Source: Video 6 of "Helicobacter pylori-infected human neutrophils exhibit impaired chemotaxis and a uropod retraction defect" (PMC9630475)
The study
The authors infect neutrophils (PMNs) purified from the blood of healthy donors with H. pylori (5 bacteria per cell) and compare their migration with that of uninfected cells, with and without drugs that act on the myosin IIA pathway.

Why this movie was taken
It belongs to a set combining infection with inhibitors. The cells were infected for 4 hours and treated with Blebbistatin (25 µM), a myosin IIA inhibitor, then filmed in one channel of an EZ-TAXIScan chamber. Cells are loaded at the top; the chemoattractant fMLF (1 µM) is injected at the bottom, so the gradient rises downward. The view looks like unstained transmitted light; no fluorescent marker is described. Single panel, 181 frames; the methods give 3 images per minute for 60 min, about 20 s apart. No clock or scale bar is visible. The movie was identified from its file number and the supplement list; the frames carry no label.

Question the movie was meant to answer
How do infected, Blebbistatin-treated neutrophils move and what shapes do they take in an fMLF gradient?

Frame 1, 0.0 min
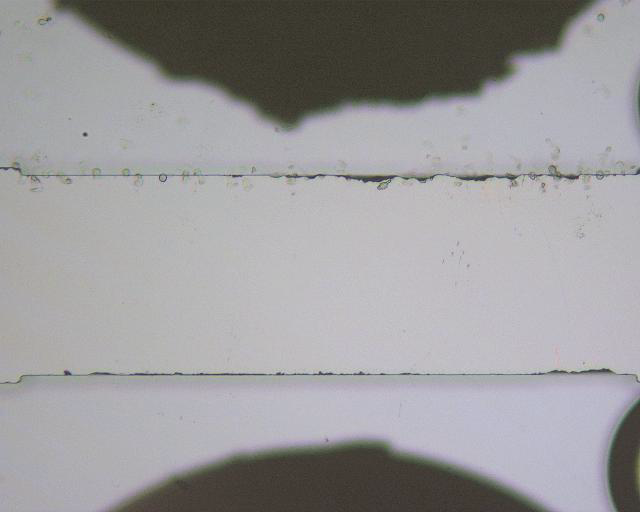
Human neutrophils wait at the loading edge of a shallow channel, with almost none yet committed to crossing it toward the fMLF source on the far side. fMLF mimics the formylated peptides that bacteria release. In neutrophils generally, the receptor FPR1 reads it through Gi proteins, and PI3K and Rac then drive branched actin growth into a leading pseudopod. At the rear, RhoA and ROCK activate myosin IIA, which contracts the cortex, confines protrusion to one front and pulls the uropod off the surface.

These cells have carried H. pylori for 4 hours, and Blebbistatin holds their myosin II in a state that binds actin weakly. The experiment therefore asks how infected cells move and what shapes they take when the front can still push but the rear contracts poorly. If detachment fails, long trailing tails would be expected.

At this moment most cells lie along or behind the channel lip, and most of those in focus look round or slightly oval, without clear fronts or tails. A few sit just inside the lip, and at least one of these is already stretched obliquely with its narrow end toward the lip, so polarization may have begun in a minority. One possible cell lies farther in, perhaps carried there during loading. The tiny specks deeper in the channel are too small to be neutrophils, and a single frame cannot show movement.

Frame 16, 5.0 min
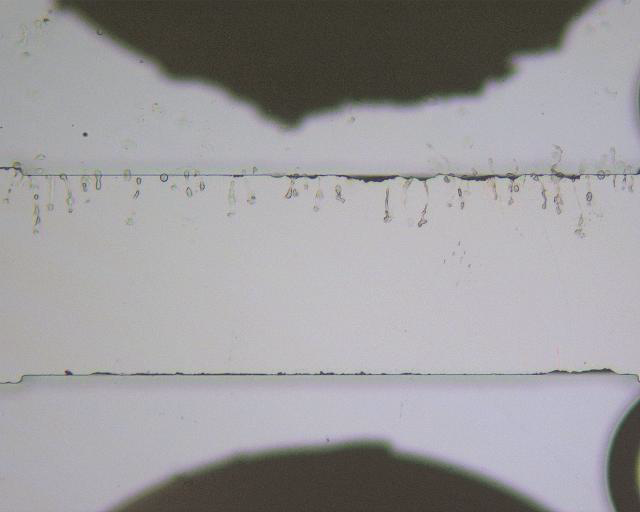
The neutrophils have read the fMLF gradient and polarized toward it: within about a minute cells begin pushing past the lip, and by 5 minutes the leading ones have crossed a fifth to just over a quarter of the channel. Their paths run nearly straight toward the source, so sensing and front protrusion, presumably Rac-driven actin assembly, still work after infection and with myosin II inhibited.

The rear is what fails to keep up. From about 2.7 minutes several cells have a compact front joined by a thin strand to the lip, and the strand lengthens as the front advances. This fits the predicted tail-release defect: the front pulls forward while adhesions at the back hold, probably because the weakened cortex cannot peel them off. The drug is the likelier cause: in the study's companion movies, uninfected Blebbistatin-treated cells draw the same long tails from the lip, whereas infected cells without the drug have mostly left it as compact bodies by this time.

The response is uneven. Some cells stay round at the lip, and at least one moves in without a long tail. The possible cell farther in has stayed put, so it did not lead this advance.

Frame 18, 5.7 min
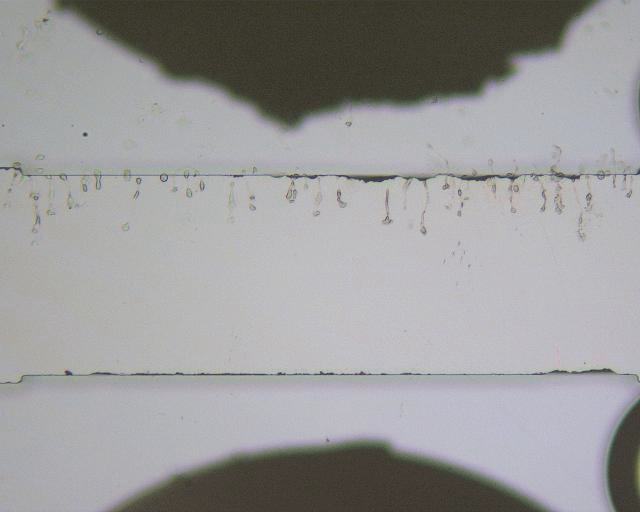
The neutrophils keep moving toward fMLF while their rears stay put, so over these 40 seconds they stretch more than they travel. The cell with one of the longest strands advances its front by about 4–5% of the channel width, while the back of its strand remains at the lip. Its neighbour's front barely advances but spreads sideways into an anchor-like shape. Probably actin is still pushing there while drag from the tail restrains it, and weak myosin II lets the protrusion broaden.

That neighbour's tail appears to end just inside the channel, short of the lip. Adhesion to the channel floor could therefore hold a rear, rather than only snagging at the edge. Near the same stretch of lip, another cell moves in and draws out a thin new strand, so slow release is already apparent at entry.

One cell farther along advances without a visible long tail, so tail retention is common but not universal. No long tail clearly snaps or retracts in this interval.

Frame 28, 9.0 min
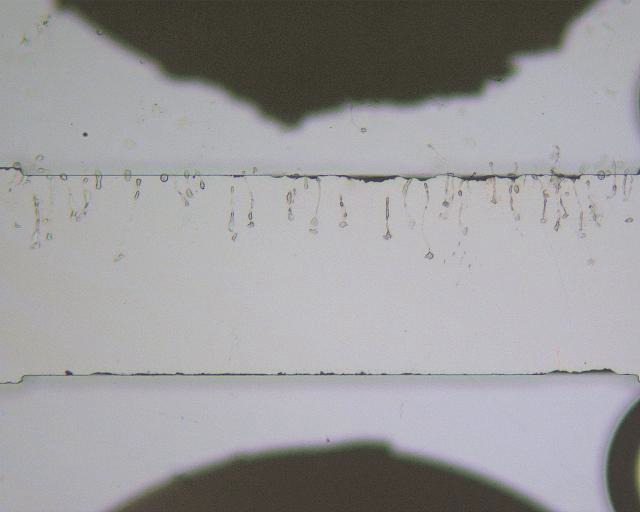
The neutrophils keep pulling toward fMLF against rears that let go slowly, and drawn-out tails become the common shape along the lip. The leading tailed cell moves its front about 12% of the channel width, to roughly 40% across, at a fairly even pace but about half that of the previous 40 seconds. Its tail narrows to a fine thread with a small swelling still near the lip. Probably some cytoplasm is stranded there because the rear cortex cannot squeeze it forward.

Its anchor-shaped neighbour gains only about 8%. Its rear creeps forward but lags the front, so adhesion there slows release without blocking it.

Cells without a visible long tail, including one near the far left of the lip, cover about 15%, which hints that tails cost speed. Near the right end, one cell tethered earlier in the interval now appears free, and another has moved ahead of its cluster without a visible tail. Some release is therefore still possible, perhaps through residual myosin activity or front traction alone. Several round cells remain at the lip.

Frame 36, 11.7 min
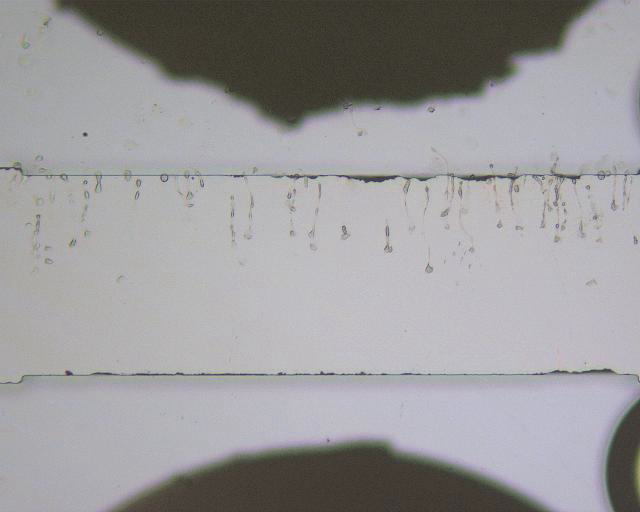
The neutrophils now begin resolving some of their tails, so their rears are slow to let go but not permanently stuck. The anchor-shaped cell moves its rear forward more than its front, shortening as it goes. A cell to its left goes further: its trailing strand disappears between about 10.7 and 11.3 minutes, leaving a compact body. Elastic recoil, residual myosin activity or weakening adhesions could explain this, and the movie cannot separate them.

The leading tailed cell shows the opposite outcome. Its front gains only about 7% of the channel width, while the swelling on its thread stays near the lip and the thread lengthens. Another cell draws out a long, curved strand beside the stationary specks.

Two cells without visible tails advance about 11%, passing the middle of the channel and supporting the idea that retained rears cost speed. The one toward the right broadens into a crescent, probably a wide actin-driven front. Some round cells still have not left the lip.

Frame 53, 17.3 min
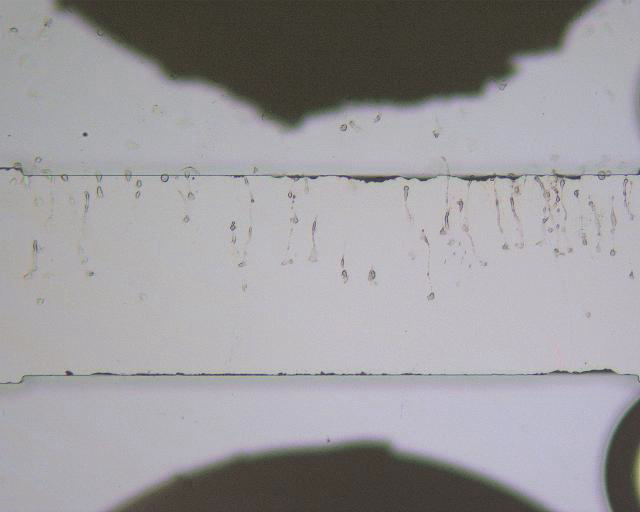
The neutrophils go on releasing their rears late and gradually, and even the most tethered one now begins to recover. The leading tailed cell advances its front about 14% of the channel width, to roughly 60% across, at much the same pace as before. The swelling on its thread, long held near the lip, travels over 20%, so the tail shortens without visibly snapping. That swelling is therefore probably still-connected rear cytoplasm being reeled in as adhesions yield, through front traction, elastic recoil or residual myosin II activity.

Release is not final. The anchor-shaped cell loses its long tail by about 13.7 minutes while its front stalls, then veers obliquely before advancing again as a compact body. Its left neighbour, already released, covers about 21%, but from about 16.3 minutes it stretches again and by 17.3 minutes trails a fresh tail in open channel, well away from the lip. A new adhesion on the channel floor can therefore hold a rear that had come free.

Many cells nearer the lip still trail long strands and gain only about 8–12%. Others on the loading side now move toward the lip, one with a faint tail, so recruitment continues, while a few round cells remain unpolarized.

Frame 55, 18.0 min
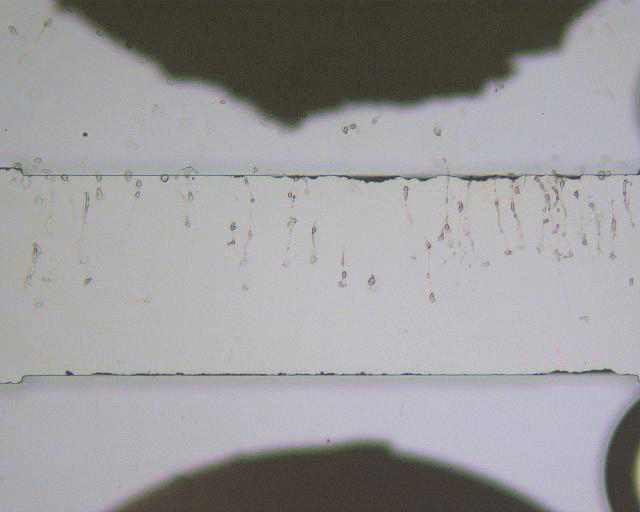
Over these 40 seconds, several stretched neutrophils gather in trailing material while their fronts nearly pause, so they shorten from the back without crossing much ground. In the leading tailed cell, the front gains only about 1% of the channel width, but the swelling on its thread moves about 4% and becomes more compact. On the strand that still reaches back over the lip, an elongated body slides forward about 4% and rounds up, closing on the front, which gains about 3%, while the strand stays attached. Tension stored in a stretched cell, traction from the front or residual myosin II could each drive this.

Some swellings are as large as a cell body. They may hold much of the tethered cell's cytoplasm, or even its nucleus, but a second neutrophil travelling along the same strand would look alike in unlabelled images. The rounded body on the lip strand now sits beside the front rather than behind it, which makes that second reading plausible there. A nearby compact cell advances about 3%, so fMLF guidance persists. Many strands near the lip remain, and no long tail clearly snaps.

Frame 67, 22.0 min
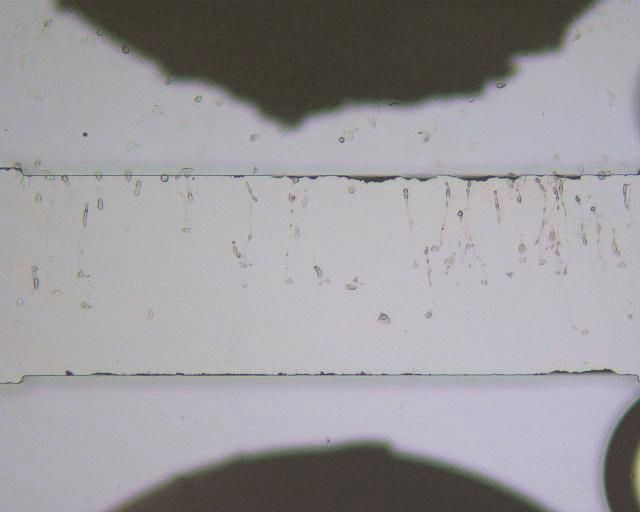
The neutrophils show that swellings on a strand can be different things. On the strand that reached over the lip, the rounded body leaves the track at about 18.7–19 minutes, passes the strand's own front and moves on alone, so it was probably a second neutrophil. The strand and its front stay behind it, and the strand's rear finally clears the lip by 22 minutes.

The leading tailed cell is different. Its front gains about 9% of the channel width while its swelling stalls and the thread between turns beaded, which suggests a thin membrane tube becoming unstable under tension. The visible thread ends short of the front, but a faint trace in the gap by 22 minutes means a link finer than these images resolve may persist.

Fronts far across also spread. The crescent-shaped cell, ahead of all others at nearly 80% across, stretches across the gradient at 21.0–21.7 minutes and shows two bodies at 22.0. One long-tailed cell near mid-channel draws in its tail by about 21 minutes, hardly advancing, then widens. Its compact neighbour crosses about 18% and turns ragged from 20.3 minutes. Rac-driven actin probably keeps pushing along edges that weak myosin II cannot confine.

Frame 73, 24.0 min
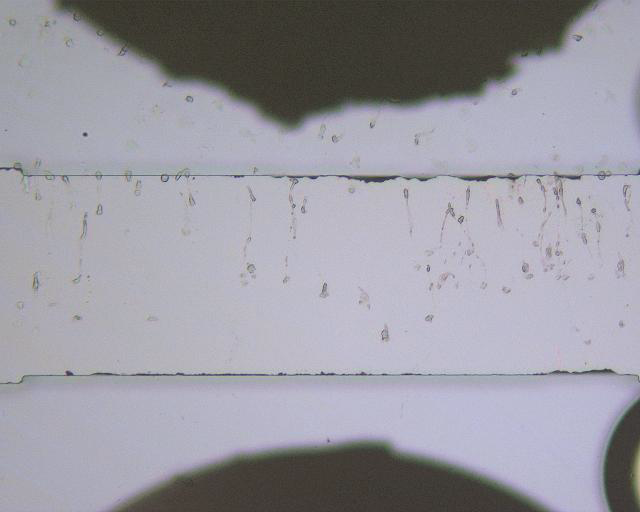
The rear parts of stretched neutrophils keep moving while several fronts slow, so much of this interval goes to catching up. The stalled swelling of the leading tailed cell resumes, advancing about 9% of the channel width while its front gains only about 2%. The beaded thread ahead of it shortens almost to nothing with its tip roughly fixed, and a faint line now runs from that tip to the front. The swelling is therefore not inert residue: it is probably a still-connected cell body being hauled along an anchored thread, although a second neutrophil following the same path remains possible.

Toward the left, an elongated body similarly slides about 10% and closes on a slower front, leaving a strand behind.

The broad fronts are not permanent. The ragged compact cell narrows as it gains about 8%, nearly catching the foremost cell, and the sideways-spread cell stretches obliquely, then turns toward fMLF. The split crescent separates instead: one body advances to about 83% across while the other stays back. Competing actin protrusions probably resolve into one in some cells but not all.

On the loading side, one cell draws out a thin tail before reaching the lip, so tail retention does not require channel entry.

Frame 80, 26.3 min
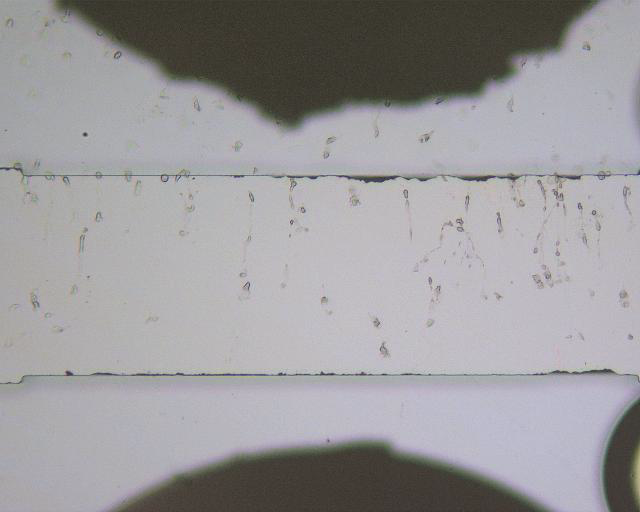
The neutrophils keep cycling between spreading and re-forming a single front, so weak myosin II probably destabilizes polarity without abolishing it. The ragged compact cell advances about 8% of the channel width, to almost 90% across, overtaking the split crescent, which has stalled just past 80%, and it turns lobed again by 26 minutes. The formerly sideways-spread cell gains about 12% as it re-forms a compact body. In the crowded group to the right, a round cell broadens sideways at 25.7–26.0 minutes, then tightens again. Competing Rac-driven protrusions probably form and collapse with little cortical restraint.

The leading tailed cell gains only 2–3%, while its swelling advances about 6% along a faint thread that still reaches the front. A connected cell body or a following neutrophil would both fit. The cell that earlier slid off the lip strand, now beside it, narrows from an arch to an oval whose front converges on the same thread; following a trail or chance contact could explain this.

Further left, another tailed cell moves its front about 7–10% while a swelling on its strand stays put, so rear retention persists. Cells still approach the lip from the loading side.

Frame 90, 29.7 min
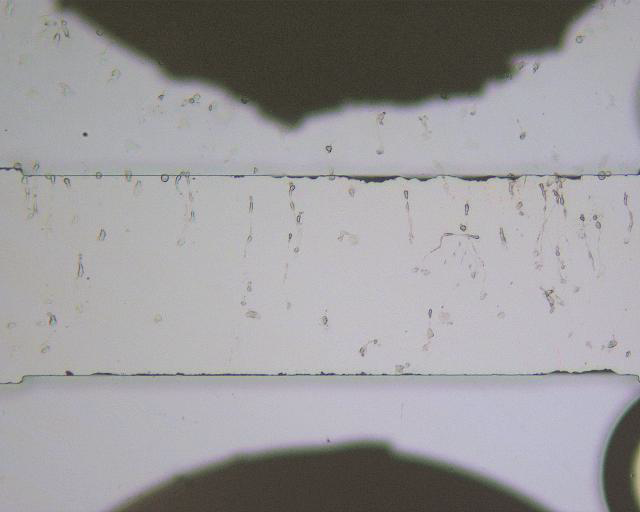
The neutrophils complete the crossing without regaining stable polarity: the leader comes within a few percent of the far edge by 28.7–29 minutes and touches it by 29.7 minutes. The cell behind it gains roughly 13% of the channel width, but at 28.7 minutes it carries two prongs, and by 29.7 minutes it is an oblique dumbbell. Two Rac-driven fronts probably competed until one prevailed, with too little myosin II contraction to retract the other promptly.

In the leading tailed cell, the swelling advances about 16% and the front about 12%, narrowing the gap along the thread. The oval neighbour veers off and twice spreads into a pale, probably thin, sheet, which weakens my suggestion that it was following the same thread.

A compact, untethered cell nearer the lip covers about 18% and then opens into an arch, so two limbs can arise from a single cell. A different arch forms beside the stationary specks: from about 27 minutes a stretched body bridges the rear of the former lip strand and the curved strand. Those two strands entered as separate tailed cells, so this arch is cells caught on each other, not one cell with two fronts.

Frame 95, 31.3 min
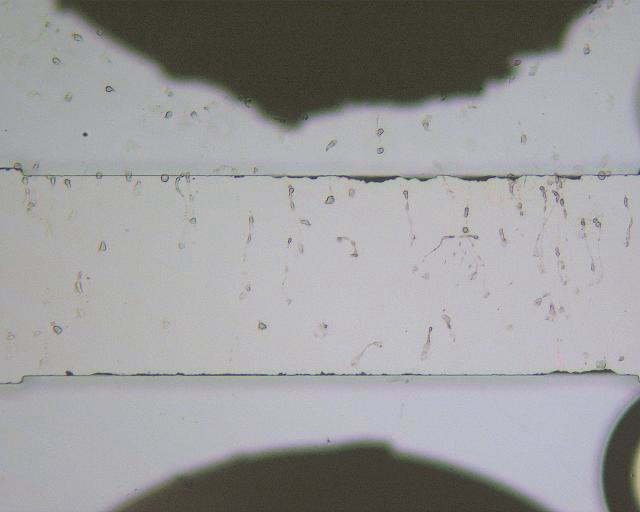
The leading tailed neutrophil finally brings its rear and front together. Its swelling advances about 8–9% of the channel width and the front about 5%, until by 31.3 minutes they form one elongated cell with a narrow rear and a broad, pale front. This favours a still-connected cell body over a second neutrophil, although two overlapping cells could look similar.

Polarity elsewhere is being rebuilt by stretching. The oblique dumbbell extends its front toward fMLF while its rear lobe barely moves, so the losing lobe probably becomes the retained tail. The pale spread cell draws out a narrow front, and the arch pushes one limb forward into a hook. Paired fronts also arise before entry: on the loading side a single cell elongates and by 30.3–30.7 minutes is an arch with both ends pointing into the channel. Actin probably pushed in two places at once while myosin II was too weak to let one front suppress the other.

The leader crosses the far edge and spreads along it, and another cell, ragged at 31 minutes, reaches that edge. A newcomer passes the lip and covers about 12%, drawing a thin, faint strand back toward the lip from about 30.7 minutes, while the bridged strands stay held.

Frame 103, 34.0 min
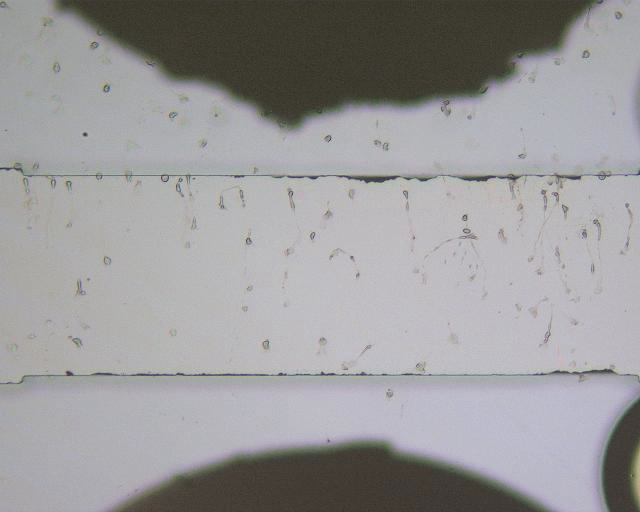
The neutrophils finish rear recovery in some cells while paired fronts create fresh tethers. The leading tailed cell contracts into a compact body near the far edge, its rear advancing about 18% of the channel width and its front about a third of that. This strengthens the case for one stretched cell, although elastic recoil or residual myosin II could have closed it.

The arch that formed on the loading side now straddles the lip: its two ends enter from about 32.0 minutes and move toward fMLF in parallel, with the strand between them drawn across behind. Because one cell was seen opening into this arch, one neutrophil with two fronts, probably both Rac-driven, is more likely than two adherent neighbours. Weak myosin II would leave neither front able to suppress the other.

The hooked cell pushes its front about 10% while its rear lobe lags, leaving swellings along the bridge. Nearer the lip, the recent newcomer widens, narrows and goes on trailing its faint strand. Meanwhile the oblique dumbbell's rear stays held, whereas the leader, now compact, moves beyond the far edge, so prolonged tethering is not inevitable.

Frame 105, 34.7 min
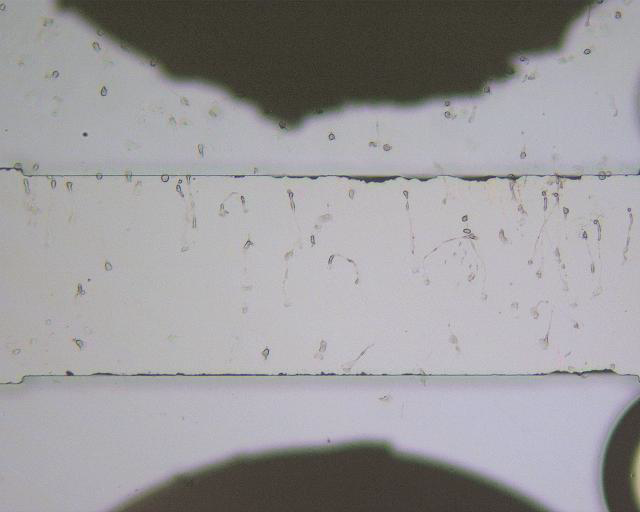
The hooked neutrophil shows that a retained rear need not stay a passive tail. Its lagging lobe moves about 4% of the channel width toward fMLF, growing longer and more distinct, while the original front gains about 3%, and the hook becomes an arch with two limbs facing the source. The former rear probably regained Rac-driven protrusion, or bridge cytoplasm flowed into it, with too little myosin II tension to enforce one front. In neutrophil-like HL-60 cells, a ROCK inhibitor that lowers myosin phosphorylation likewise makes the rear more responsive to new receptor input (PMC8595366). This cell entered as one compact body, so two linked cells are unlikely. The paired fronts near the lip also advance in parallel.

The once most tethered cell, compact at 34.0 minutes, crosses the far edge in a stretched form, so even its long tether did not stop it.

Broad fronts keep returning. The leader beyond the edge spreads sideways, and a pale cell nearer the lip widens across the gradient. The oblique dumbbell's rear lobe thins to a taper with its tip still held, probably because its contents moved forward past an intact adhesion. Another cell inside the lip still trails a faint strand back to it.

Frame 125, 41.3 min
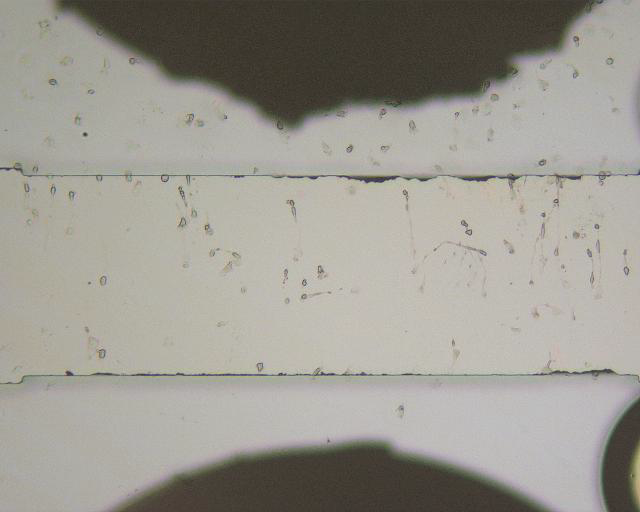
The hooked neutrophil changes which limb leads. The lagging limb advances about 18% of the channel width, draws level with the original front by about 38 minutes and then passes it. The original front gains only about 4%, pales, and from about 37.7 minutes is joined, if at all, only by faint beads; it stays behind as a thin patch. The tail is instead the swelling at the bend, which follows the new front. The cell body thus seems to have committed to one limb and abandoned the other, with weak myosin II perhaps leaving the choice open.

The paired fronts near the lip cover 20–28% and remain linked. A second linked pair, nearer the far edge, shows the opposite of progress: the line to its right-hand partner shortens, and the body near that tip falls back about 9% between 36.7 and 40 minutes, perhaps pulled by tension. Two neighbouring cells could explain this pair.

Other cells barely advance: several long-tailed ones stay stretched, and a body slides along the strand beside the specks, then parks near the bend of its right limb by 38 minutes.

Beyond the far edge, the leader alternates between pale, spread and darker, compact shapes with little advance, perhaps because the gradient is weaker there. Recruitment continues on the loading side.

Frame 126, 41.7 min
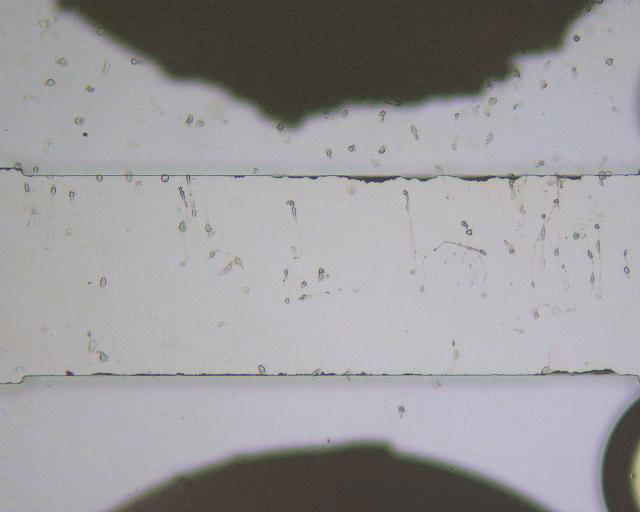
Most fronts barely advance over these 20 seconds, so the neutrophils mainly reshape against rears that are still held. Several long-tailed cells, including those at the limbs of the arched strands in mid-channel, gain about 1% of the channel width or less, and their strands neither snap nor visibly shorten. Actin assembly at the front is probably matched for now by the pull of the adherent rear.

In the second linked pair, nearer the far edge, the right-hand member appears to reach sideways as a pale, thin extension while the other stays nearly still. The extension ends where a separate small cell lay 20 seconds earlier, so contact between neighbours explains it at least as well as a protrusion turned across the gradient.

At the far edge, a tailed cell shifts its body about 2% forward into a pale, triangular front against the edge, leaving a fine strand behind. Beyond it, the leader tightens again without clear progress. Exposure changes between frames, so I read shape here rather than darkness.

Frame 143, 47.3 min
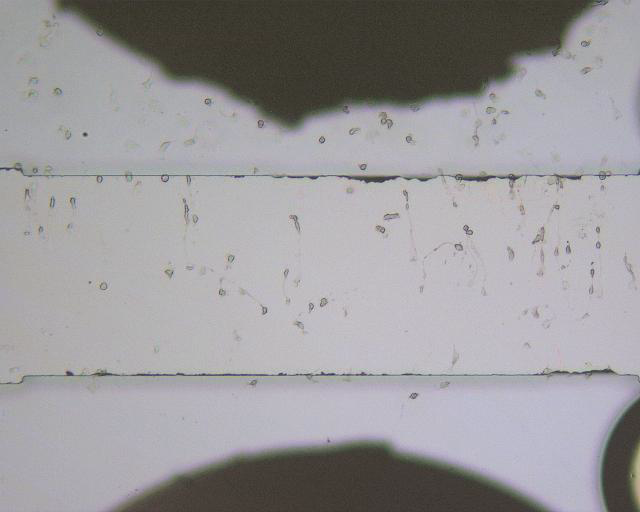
Some tethered neutrophils now lose ground as well as stall. The cell with a long strand near mid-lip keeps its rear fixed while its pale front, farthest forward at about 42–45 minutes, slips back roughly 4–6% of the channel width. Another, still attached across the lip, advances until about 45.7 minutes, then falls back about 4%. Tension in the stretched membrane may outweigh Rac-driven actin pushing there, even with little myosin II contraction, although a thinning front would also seem to retreat.

The paired fronts near the lip begin to resolve. The right one drives obliquely toward fMLF and the strand back to its partner straightens, while the left one gains only about 8% and pales. On the way it collides with a compact cell at about 43.7–45 minutes; one body goes on, about 25% farther than the right front began, and the other stays on the line, so which cell continued is unclear.

The body on the arched strand rounds up by 47.3 minutes, withdrawing from its parked end while both beaded limbs stay fixed.

Untethered cells still migrate well. A compact cell left of center gains about 23%, and two newcomers enter without visible tails, though one broadens across the gradient by 47.3 minutes. The contrast supports retained rears, rather than lost gradient sensing, as the main brake.

